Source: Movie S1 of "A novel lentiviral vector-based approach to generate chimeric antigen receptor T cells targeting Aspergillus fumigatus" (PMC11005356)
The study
The authors build a chimeric antigen receptor (CAR) from the binding domain of a mouse antibody against the mold Aspergillus fumigatus, introduce it into human T cells with a lentiviral vector, and test how these cells behave towards the fungus in culture and in infected mice.

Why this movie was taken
It is part of the first validation of the CAR T cells, made from human blood mononuclear cells and cultured together with A. fumigatus. Single panel: a grey transmitted-light image overlaid with green fluorescence. The CAR construct carries GFP, so green reports CAR-expressing T cells (brighter means stronger expression); cells without the construct are not green. Some experiments in the paper also use a GFP-expressing fungus (AF-293-GFP); whether this movie does is not stated, so the source of green is not fully certain. The instrument, cell-to-fungus ratio, frame interval and total duration are not stated for this movie, and no clock is printed. Scale bar 100 µm; field 0.65 x 0.55 mm.

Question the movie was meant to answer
How, if at all, do CAR-expressing T cells interact with the fungus over time, and do cells with different green brightness behave differently?

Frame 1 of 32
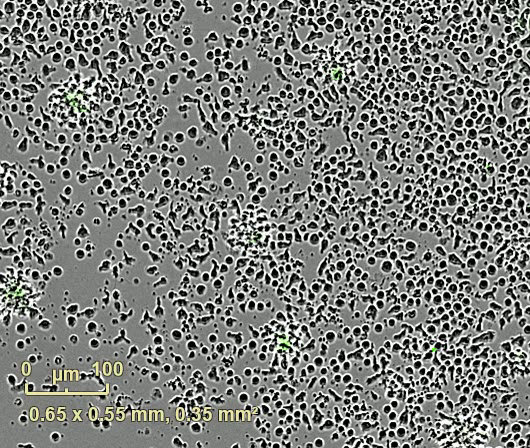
Human T cells and *Aspergillus fumigatus* share this culture. In a CAR T cell, the antibody-derived domain should bind the fungal surface directly, without antigen presentation by MHC. In other CAR systems, receptor clustering then triggers signalling, arrest on the target, cytokine release and delivery of perforin and granzymes. The fungus, for its part, normally progresses from 2–3 µm conidia through swelling to branching hyphae. The experiment asks whether CAR-bearing cells find and hold the fungus, and whether GFP level, a proxy for CAR expression, changes that behaviour.

At the start, the lymphocytes are dense and many look active: among round cells roughly 10–14 µm across, many are elongated or drawn into tails, the shape of polarised, crawling T cells. Others have already gathered into piled-up clusters about 50–70 µm wide, and GFP signal is concentrated in the cores of several of these. Most dispersed cells show no detectable GFP, so they are probably untransduced or express little CAR.

The clusters may be CAR T cells gathered on fungus, but activated T cells also clump with one another, and a GFP-expressing fungus could supply the core signal. No hyphae are recognisable, so fungal contact is not yet established.

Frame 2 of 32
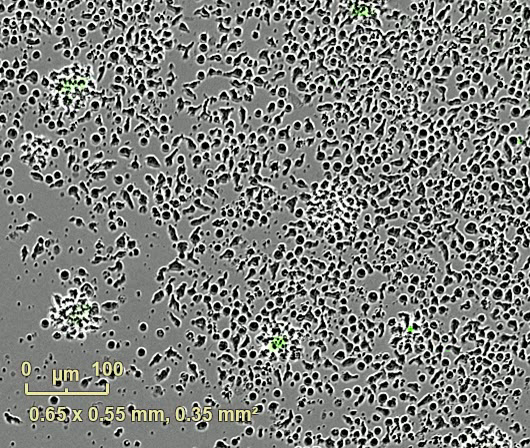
The T cells are crawling more actively, and their clusters appear to travel as whole units. In the crowded region, many cells that were round are replaced by elongated, tailed ones, a shape typical of actin-driven migration. Cell positions reshuffle too much between frames to trace individuals.

If clusters are matched by neighbourhood and GFP, the one at the left edge has moved roughly 75 µm inward, while the lower-central cluster has barely moved. Others shift in different directions, so movement of the field alone would not explain it. These clusters are therefore probably loosely attached and pulled by their own crawling cells, although currents could also push them. That mobility argues against anchoring on an extensive hyphal mat, but not against a core of conidia or germlings.

GFP stays concentrated in several cores, yet other clusters carry almost none, so strong CAR expression does not seem necessary for membership. The brightest compact source now lies about 40 µm away, beside a small cell group. No hyphae are recognisable, so fungal engagement remains unproven.

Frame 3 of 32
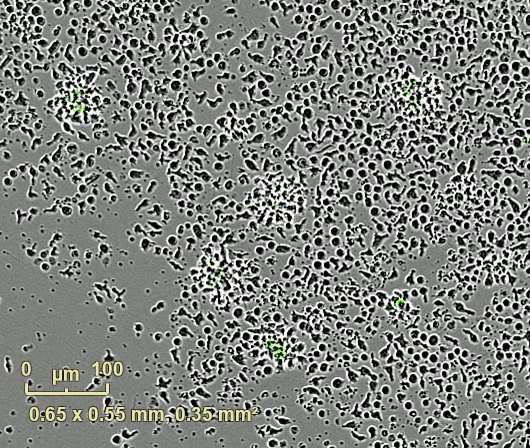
The T cells keep gathering and the clusters keep moving, but not equally. Matched by neighbourhood and GFP, the lower-central cluster has moved only about 10 µm and the upper-left one about 20 µm, while the GFP-poor central cluster appears to have shifted roughly 65 µm. The GFP-positive upper cluster, however, may have travelled over 100 µm, so GFP does not simply predict anchoring. The cluster in the sparse lower-left area is gone from its place. It may be the faintly GFP-positive one now near the centre, but such a long move makes new assembly equally plausible.

On the right, looser groups without detectable GFP have formed among crawling cells. Ordinary adhesion between activated T cells, probably through integrins such as LFA-1 binding ICAM-1, could explain these without fungal recognition.

Within the GFP-positive clusters, signal remains patchy and central, consistent with several CAR T cells grouped together, though fungal GFP is not excluded. No hyphae are recognisable.

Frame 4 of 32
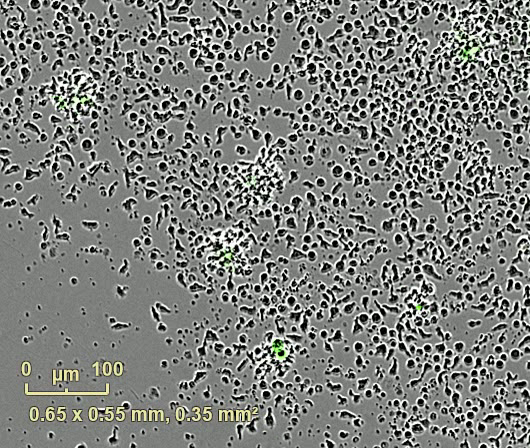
The T cells are consolidating some clusters while looser groups disperse. The lower-central and neighbouring faintly GFP-positive clusters have become tighter and rounder, probably as cells pull on one another through adhesions. In the lower-central cluster, patchy GFP has condensed into one or two brighter bodies roughly 10–15 µm across. That is T-cell size, far above a 2–3 µm conidium, which favours CAR T cells in the core. The brightening more likely reflects cells packing together or coming into focus than new CAR expression.

Mobility still does not follow GFP. The lower-central and upper-left clusters moved only about 5–10 µm, whereas the upper-right GFP-positive cluster, if matched correctly, moved about 85 µm. The central cluster, with weak GFP, shifted roughly 30 µm. A loose GFP-negative group on the right has spread out, suggesting weak, reversible T-cell adhesion. Tight clusters may therefore have something holding them together, but without visible hyphae this need not be fungus.

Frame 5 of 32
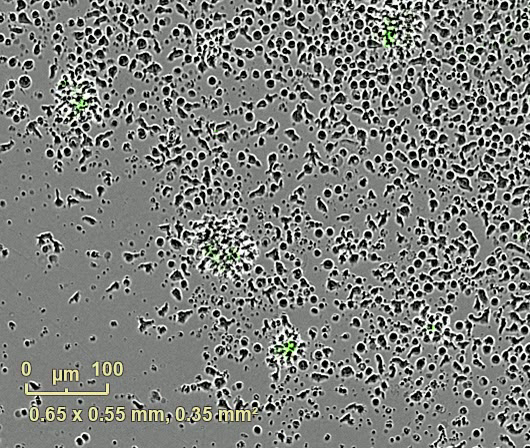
Two T-cell clusters have probably fused. The weakly GFP-positive central cluster is gone from its place, and its neighbour, almost stationary, is now a larger aggregate about 80 µm across with two separate GFP patches. The merger itself falls between frames, but the central cluster had already been moving and would have needed to travel roughly 80 µm. Such coalescence suits crawling cells that pull their aggregates along until adhesions on the two surfaces meet. It needs no fungus, although a shared target or chemokines could also draw the clusters together.

The upper-right GFP-positive cluster appears to have moved about 100 µm, while the upper-left and lower-central ones shifted only 5–10 µm, so GFP still does not predict anchoring. In the lower-central cluster, the compact GFP bodies have become patchy again, so the condensation I described was reversible and weakens my size-based argument for CAR T cells.

One branched figure about 30 µm long lies among dispersed cells, but it is probably touching T cells rather than a hypha.

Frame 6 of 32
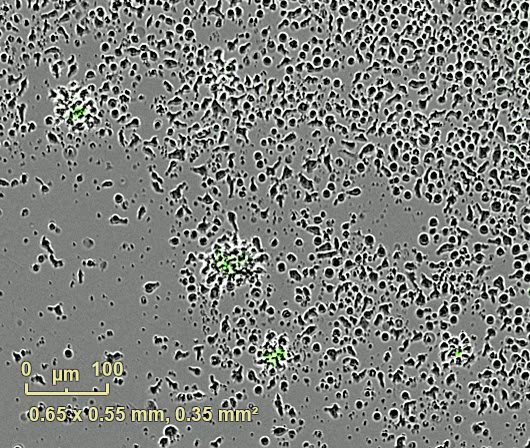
The T cells of the probably fused aggregate are consolidating: it has shrunk from about 80 µm to roughly 75 by 60 µm, and its two GFP patches now lie closer together. Adhesion and cortical tension probably pull the members inward, as coalescing cell aggregates do. One elongated cell at its upper edge has a tail trailing to the cluster, so it could be leaving while tethered or being drawn in.

Near the lower right, cells now form a rosette around one compact GFP source about 10 µm across, which was fainter within a loose group about 40 µm away, if correctly matched. This suits T cells gathered around a bright CAR T cell, but fungal GFP would look similar.

The upper-right GFP-positive cluster is gone. It lay near the field edge and had been moving fast, so it probably left, though dispersal is possible. The upper-left and lower-central clusters moved only about 10–15 µm. The branched figure did not persist or grow, supporting touching T cells rather than a hypha.

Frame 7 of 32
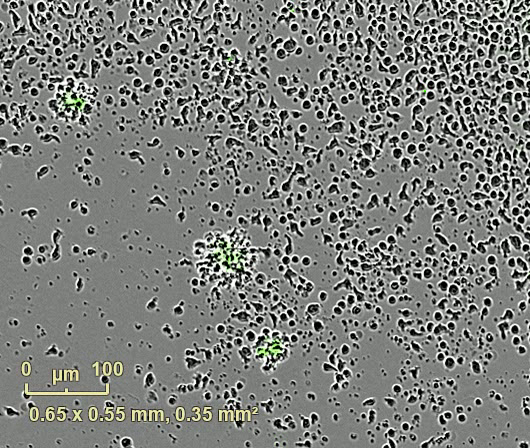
The three large GFP-positive clusters are holding together while the smaller rosette near the lower right has lost its arrangement. The rosette's cells and GFP source are no longer where they were, so its contacts were probably brief and it dispersed or moved away, which weakens it as an example of lasting CAR-driven capture. The probably fused aggregate has become rounder, about 75 µm across, and the tailed cell at its upper edge has either been drawn in or left.

All three clusters shifted by nearly the same 9–12 µm in the same direction, which suggests a small displacement of the field. The similarly small movements I reported for them earlier may therefore not be biological, and these clusters could be essentially anchored, to the plate or to hidden fungus.

A GFP spot about 4 µm wide now lies between round T cells in the crowded area. It is smaller than those cells, so a cell fragment, part of a dim CAR T cell or a fluorescent swollen conidium are all possible. No hyphae are recognisable.

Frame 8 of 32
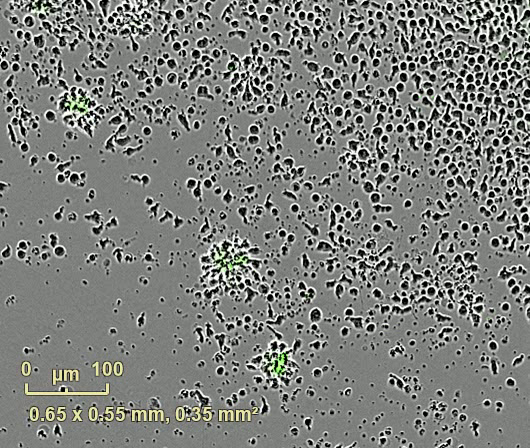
Crawling T cells are still assembling around common centres, but GFP again does not pick which centres. In the upper middle, a loose group has become a rosette of elongated cells aligned toward its middle, with only a faint GFP speck at one edge. At the top margin, a GFP-poor cluster and a weakly GFP-positive one have appeared, perhaps by moving in from outside the view. Radial alignment suits cells pulling on shared adhesions or following a local chemokine, and does not require fungus.

The upper-left and fused aggregates moved together by about 8–9 µm, supporting field displacement. The lower-central cluster moved nearly 20 µm and its GFP became elongated, so calling all three anchored was too strong.

The small GFP spot is probably now one of two fainter specks; the better match stayed put after allowing for that displacement. This argues against a crawling CAR T cell, leaving debris or a conidium possible. No hyphae are recognisable.

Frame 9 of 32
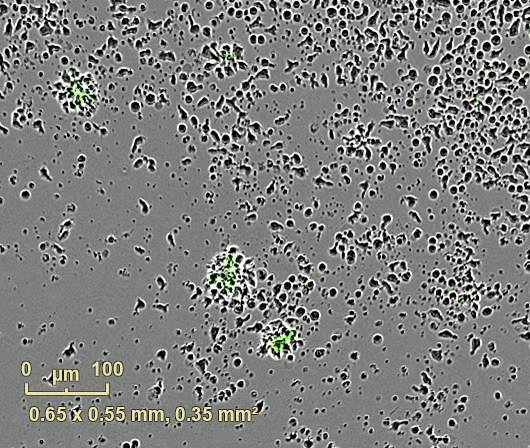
The T cells are drawing two GFP-positive aggregates toward each other, probably by crawling and adhesion at the cluster edges. The fused aggregate moved about 20 µm toward the lower-central one, which moved about 27 µm back, shrinking their centre-to-centre distance from roughly 137 to 100 µm. Intervening cells now nearly bridge them, which could help pull them together. Because the clusters moved in opposite directions, field displacement cannot explain this, and neither looks firmly anchored.

In the upper middle, cells now radiate around a GFP source. The rosette I called nearly GFP-free has probably recentred on the speck at its edge, making a CAR T cell a plausible nucleus, though fluorescent fungus is not excluded. Another rosette tightened nearby without detectable GFP, so strong CAR expression is not required.

The dispersed T cells are thinning out. Cell-sized bodies in view dropped by almost a fifth in this one step, and to about half the number at the start, with the sparse area spreading from the lower left. Crawling away, drift or death would each do this. The two groups at the top margin have left or dispersed. No hyphae are recognisable, so the loss precedes any visible filament.

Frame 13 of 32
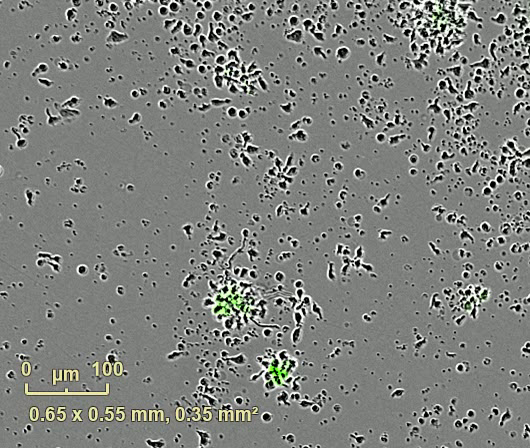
Fungal growth is now probably visible. Filaments about 3 µm wide, smooth and lengthening from a fixed base, project from the fused T-cell aggregate, as *Aspergillus* hyphae would. One above it grew from about 15 to 50 µm, then slowed; others have emerged on the side facing a star-shaped group of elongated T cells. The first candidate was a separate curved filament about 30 µm long near that group in frame 10, soon covered by cells. The aggregate therefore likely surrounds germlings whose tips are outgrowing it, so holding the fungus has not stopped extension. Long T-cell tethers are a less likely explanation.

The filaments carry little or no GFP while the core does, favouring CAR T cells as its source. Contact seems real, but CAR recognition is unproven: many surrounding cells are GFP-negative.

The dispersed T cells thinned sharply meanwhile, cell-sized bodies falling by over 40% since frame 9, so GFP-positive clusters now hold a larger share of the remaining cells. The approach of the two lower aggregates reversed, back to about 100 µm, so no merger followed. The upper-left cluster moved well over 100 µm and probably left, so it was not anchored, whereas the upper-middle rosette stayed near its place.

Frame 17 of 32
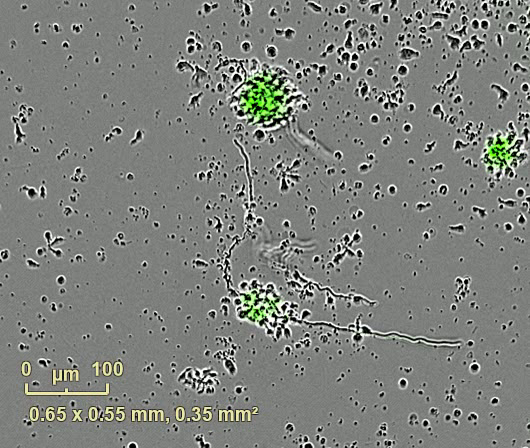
*Aspergillus* is now in sustained tip growth and outpacing the T cells around it. The lower hypha's tip has gone from about 70 to 250 µm from the aggregate's centre, with steps rising from about 35 to 60 µm per frame. The upper hypha's slowing was only a pause, since it resumed and reached about 200 µm. Vesicle-fed wall building at the apex probably drives this. T cells remain massed at the base and sit along older stretches, but both tips are bare, so any CAR-triggered attack has not stopped extension.

A strongly GFP-positive cluster about 85 µm wide appeared within one frame, at frame 14, where the weakly GFP-positive upper-middle rosette had persisted. It is far too large and bright to have grown there that fast, so it probably arrived whole and settled on the rosette. Blurred filaments emerged from it by frame 16, suggesting that fungus already lay there. Bright GFP in the cells and little in the filaments again points to CAR T cells as its source, and dense CAR T cells have not prevented outgrowth.

The hypha-bearing aggregate largely held its place, consistent with fungal anchoring. The lower-central cluster left; a compact, bright cluster with no visible hypha, perhaps the same one, then travelled about 180 and 160 µm in single frames along the right side. Bright GFP alone therefore does not hold a cluster still.

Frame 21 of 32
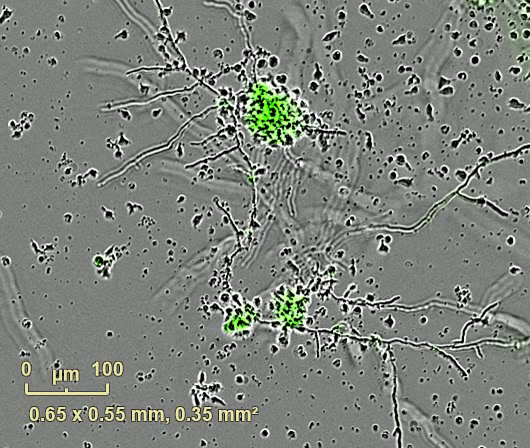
*Aspergillus* has shifted from extending a few filaments to building a branched mycelium. The lower hypha left the view and put out side branches behind its tip; the downward one grew from about 50 to 100 µm in one frame, then out of view. Another hypha advanced about 80 µm in a frame, then forked close to its former tip. Each new apex multiplies total growth, and blurred hyphae suggest spread above or below the focal plane too.

The upper hypha grew past the bright cluster's edge, and branches now fan out beyond it. That cluster stayed compact, moving only about 20 µm, part of it field displacement, so dense GFP-positive cells holding fungus still do not contain it. The lower aggregate stretched, then split into two GFP-positive groups about 65 µm apart, with a filament between them, so its cohesion was reversible. Small GFP spots on the upper hypha probably mark attached CAR T cells, but many attached cells lack GFP.

A diffuse GFP signal has also come up at the upper-right margin, probably a large GFP-positive group out of focus or just out of view. Faint signal along some filaments could be its glare, autofluorescence or weak fungal GFP.

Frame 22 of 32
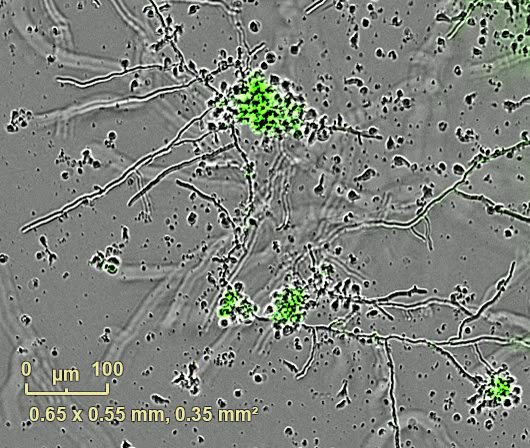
*Aspergillus* is still accelerating as a branching colony, and T-cell contact now differs visibly from tip to tip. Bare tips on the far side of the bright cluster advanced about 75–110 µm in one frame, while two tips amid T cells, one beside that cluster and one beside the lower aggregate, gained only about 35–45 µm. T cells may slow the hyphae they crowd, but branch age or local nutrients could also explain this: another fairly bare side branch grew only about 50 µm. New laterals have also emerged from the large hypha on the right.

A GFP-positive cluster about 55 µm wide now sits where two lower-right branches end, in a place nearly empty one frame earlier. Such speed suggests it arrived whole, with tips and cluster meeting, rather than assembling there. CAR binding to the wall could hold it, but chance contact is possible.

The bright cluster became less round but kept its place once field displacement is allowed for, and the two lower GFP-positive groups stayed apart. A GFP spot on the upper hypha persists, consistent with an attached CAR T cell.

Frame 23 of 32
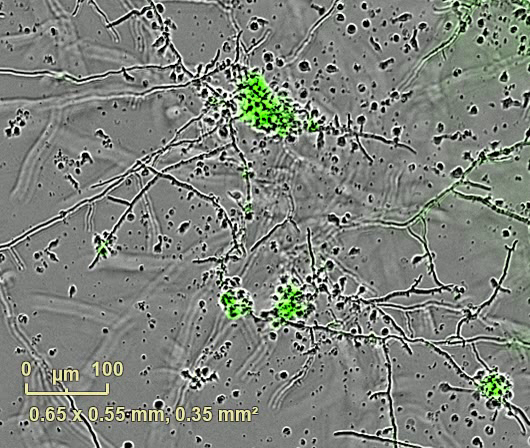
*Aspergillus* is growing straight through contact with T cells. The two branches ending in the lower-right GFP-positive cluster seem to have passed it: filaments now emerge on its far side, about 65 µm from its centre, while the cluster stays put and rounds up. Left of the bright cluster, a side branch lengthened about 90 µm into a small group with a GFP-positive cell. That group had stayed within about 20 µm of this spot for several frames, so the hypha reached the cells rather than the reverse. The cells now cling to it, with roughly 30 µm of bare tip beyond them. They therefore seem to attach to the wall without stopping the apex; CAR binding is plausible but nonspecific adhesion could look the same.

This branch had advanced about 80 µm in the previous frame, so meeting the T cells did not visibly slow it. The two T-cell-crowded tips still gained only about 40–45 µm, but the other fairly bare side branch also gained only about 45 µm, so crowding is not needed to explain the difference. One crowded tip put out laterals behind it. A forked hypha has come into focus between clusters, suggesting growth between focal planes too.

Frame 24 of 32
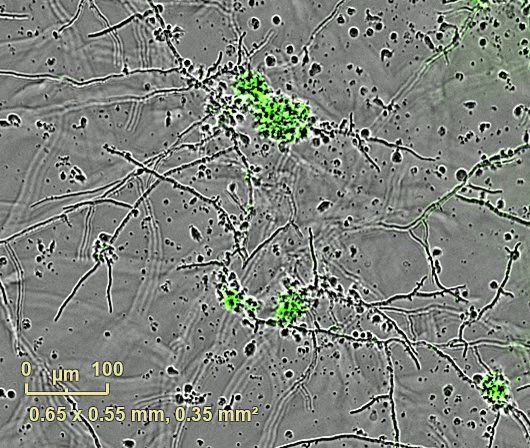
*Aspergillus* is pushing past the small T-cell group left of the bright cluster and has effectively forked there. The tip that had just cleared the group gained roughly 75 µm, and a second filament about 65 µm long now emerges from among the cells. Those cells still cling to the wall, but their GFP signal has nearly gone, so the CAR-expressing cell probably detached, moved out of focus or died. Retention there therefore does not depend on visible CAR expression.

Growth is uneven: several leftward tips gained about 55–75 µm, while the two T-cell-crowded tips gained only 20–25 µm. Some fairly bare tips farther right were just as slow, so crowding alone is a weak explanation; local nutrients or branch age may matter.

The bright cluster has stretched and pinched into two joined lobes, probably as its cells pull along hyphae beneath, while the lower-left GFP-positive group has broken into one compact source and a fainter one. The lower-right cluster holds its place as another filament emerges beyond it.

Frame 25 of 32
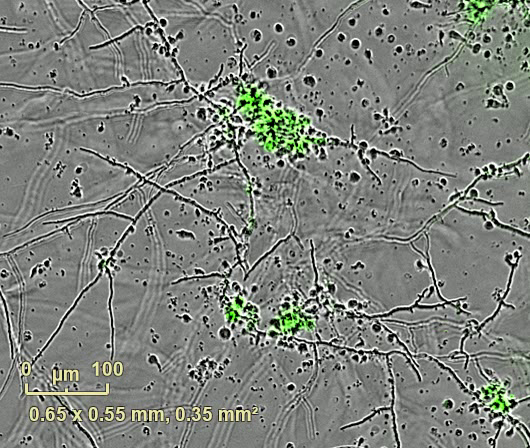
*Aspergillus* is now slowing across much of the colony, which suggests a shared limit such as nutrients, oxygen or accumulated metabolites rather than local T-cell attack. Allowing for a field displacement of about 14 µm, the leftward tips gained roughly 25–45 µm, against 55–75 µm before. The two branches beyond the small T-cell group each added about 45–50 µm. The two T-cell-crowded hyphae now differ: the tip beside the lower aggregate nearly stopped, at under 10 µm, while the one leaving the bright cluster still gained about 25 µm, its T-cell-lined stretch lying behind a bare tip. Several fairly bare tips to the right also nearly stopped, which further weakens crowding as the cause.

The bright cluster kept its place on the hyphae, and its two lobes have merged again into one band, so the pinching was reversible. GFP-positive cells now extend along the hypha leaving its right end, probably crawling along or adhering to the wall. The two lower GFP-positive groups have also loosened and become patchier.

GFP spots on the upper hypha remain in place, consistent with lasting attachment of CAR T cells. No hypha visibly breaks or lyses.

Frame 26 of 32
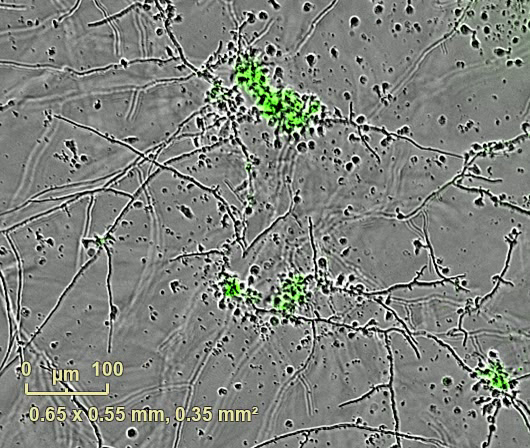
*Aspergillus* has almost stopped growing inside the colony, while some tips at its left margin still extend. After allowing for a shared field displacement of about 28 µm, most interior tips gained essentially nothing, whether bare or close to T cells. One exception is the T-cell-lined hypha leaving the bright cluster: its thin tip crept about 12 µm further and now almost touches a neighbouring hypha, so T cells along the wall have not arrested it. The longest visible leftward tip added about 35 µm, and the downward branch beyond the small T-cell group only about 20 µm, against 45 µm before. Depleted nutrients or oxygen in the crowded interior probably explain this better than contact killing, although secreted T-cell products could contribute. No hypha visibly breaks or bursts.

The bright GFP-positive cluster stays on its hyphae, but the CAR-expressing cells that had stretched along the filament at its right end have drawn back, so that spread was brief. The lower-left GFP-positive group has tightened again, while GFP spots on the upper hypha keep their places. Faint GFP remains in the small T-cell group on the left, so its earlier near-loss does not show that the CAR-expressing cell left or died.

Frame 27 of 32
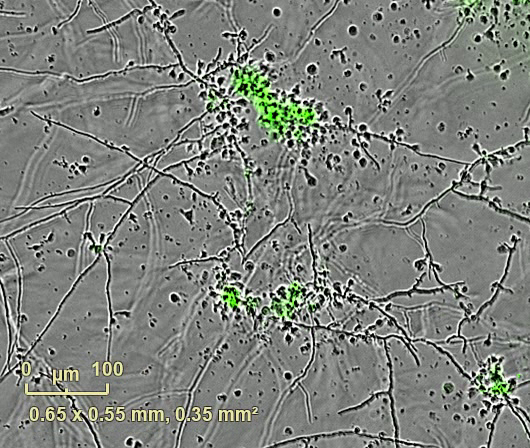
*Aspergillus* has settled into growth at its edge with an almost static interior. After allowing for a field displacement of about 8 µm, the longest visible leftward tip gained roughly 28 µm, a little less than last time, and a neighbouring one about 18 µm. The downward branch beyond the small T-cell group has now nearly stopped, like the interior tips. Those include bare ones, so depleted nutrients or oxygen still fit better than T-cell killing, and no hypha visibly breaks. The T-cell-lined hypha leaving the bright cluster has now met its neighbour; whether they fused or only crossed cannot be seen.

The T cells remain active. One beneath the bright cluster is drawn into a long tail, typical of crawling, and more cells now crowd the hyphae between the clusters. Around the lower-right cluster, radiating cells have become rounder and more piled up, while its GFP-positive core stays on the filaments. GFP spots on the upper hypha also persist, although many attached cells lack GFP, so holding on does not require detectable CAR expression.

The GFP-positive group at the upper-right margin is partly in view again. Its signal has been there, in or out of focus, since about frame 21 and came further into view when the field shifted the same way at frame 25, so this is mostly field displacement rather than new arrival.

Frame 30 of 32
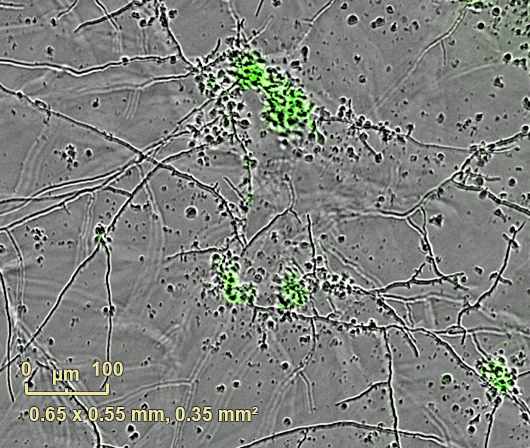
T cells are pulling their clusters into tighter masses while *Aspergillus* extends mainly at its margin. The right end of the bright GFP-positive cluster has drawn in from its hypha, leaving a rounded lower lobe and a clear gap beside the GFP-poor cells. One elongated GFP-positive cell keeps a tail joined to that lobe, so it is probably a crawling CAR T cell still tethered. The lower-right cluster's radiating cells have gathered into a compact ball on its filaments, and the two lower GFP-positive groups are more clearly separated, the left one now a chain. Actin-driven contraction and cell adhesion would explain this without killing.

The longest leftward hyphae have grown out of view, whereas most interior tips, bare or crowded, gained almost nothing and no hypha visibly breaks. An exception is a bare lateral on the hypha leading to the upper-right GFP-positive group: it gained about 13 µm in the last frame, so the arrest is not complete. GFP spots still ride on their filaments, supporting durable attachment.

The upper-right GFP-positive group has largely slipped past the field edge again as the view shifted back.

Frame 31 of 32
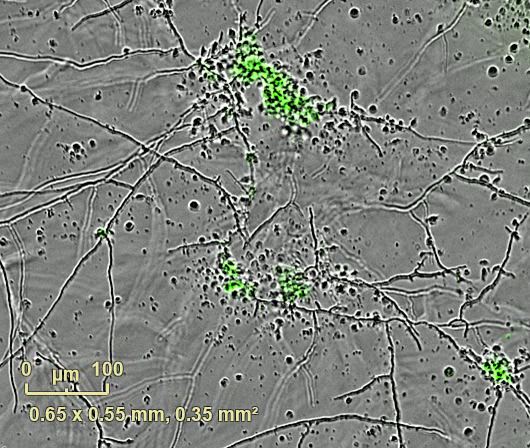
The CAR T cells have reversed much of the contraction I described last time, while most interior *Aspergillus* tips stay arrested. Allowing for a field displacement of about 9 µm, the bright cluster's rounded lower lobe has stretched back toward the hypha at its right end, and an angular GFP-positive cell now sits in the former gap. The tethered, tailed cell has gone from its place, so it was probably drawn in or crawled onto the filament. The tightening was therefore a passing phase of cell crawling and changing adhesion, not steady compaction.

The two lower GFP-positive groups have also loosened, the right one becoming dimmer and more diffuse, perhaps partly through focus. By contrast, the lower-right cluster and the GFP spots on the hyphae keep their places, so durable attachment coexists with labile clustering.

One hypha at the lower-left margin gained about 20 µm, and the bare lateral near the upper-right GFP-positive group another 13 µm or so, while the other interior tips, bare or crowded, barely moved. No filament visibly breaks, so T-cell contact still shows no clear killing.

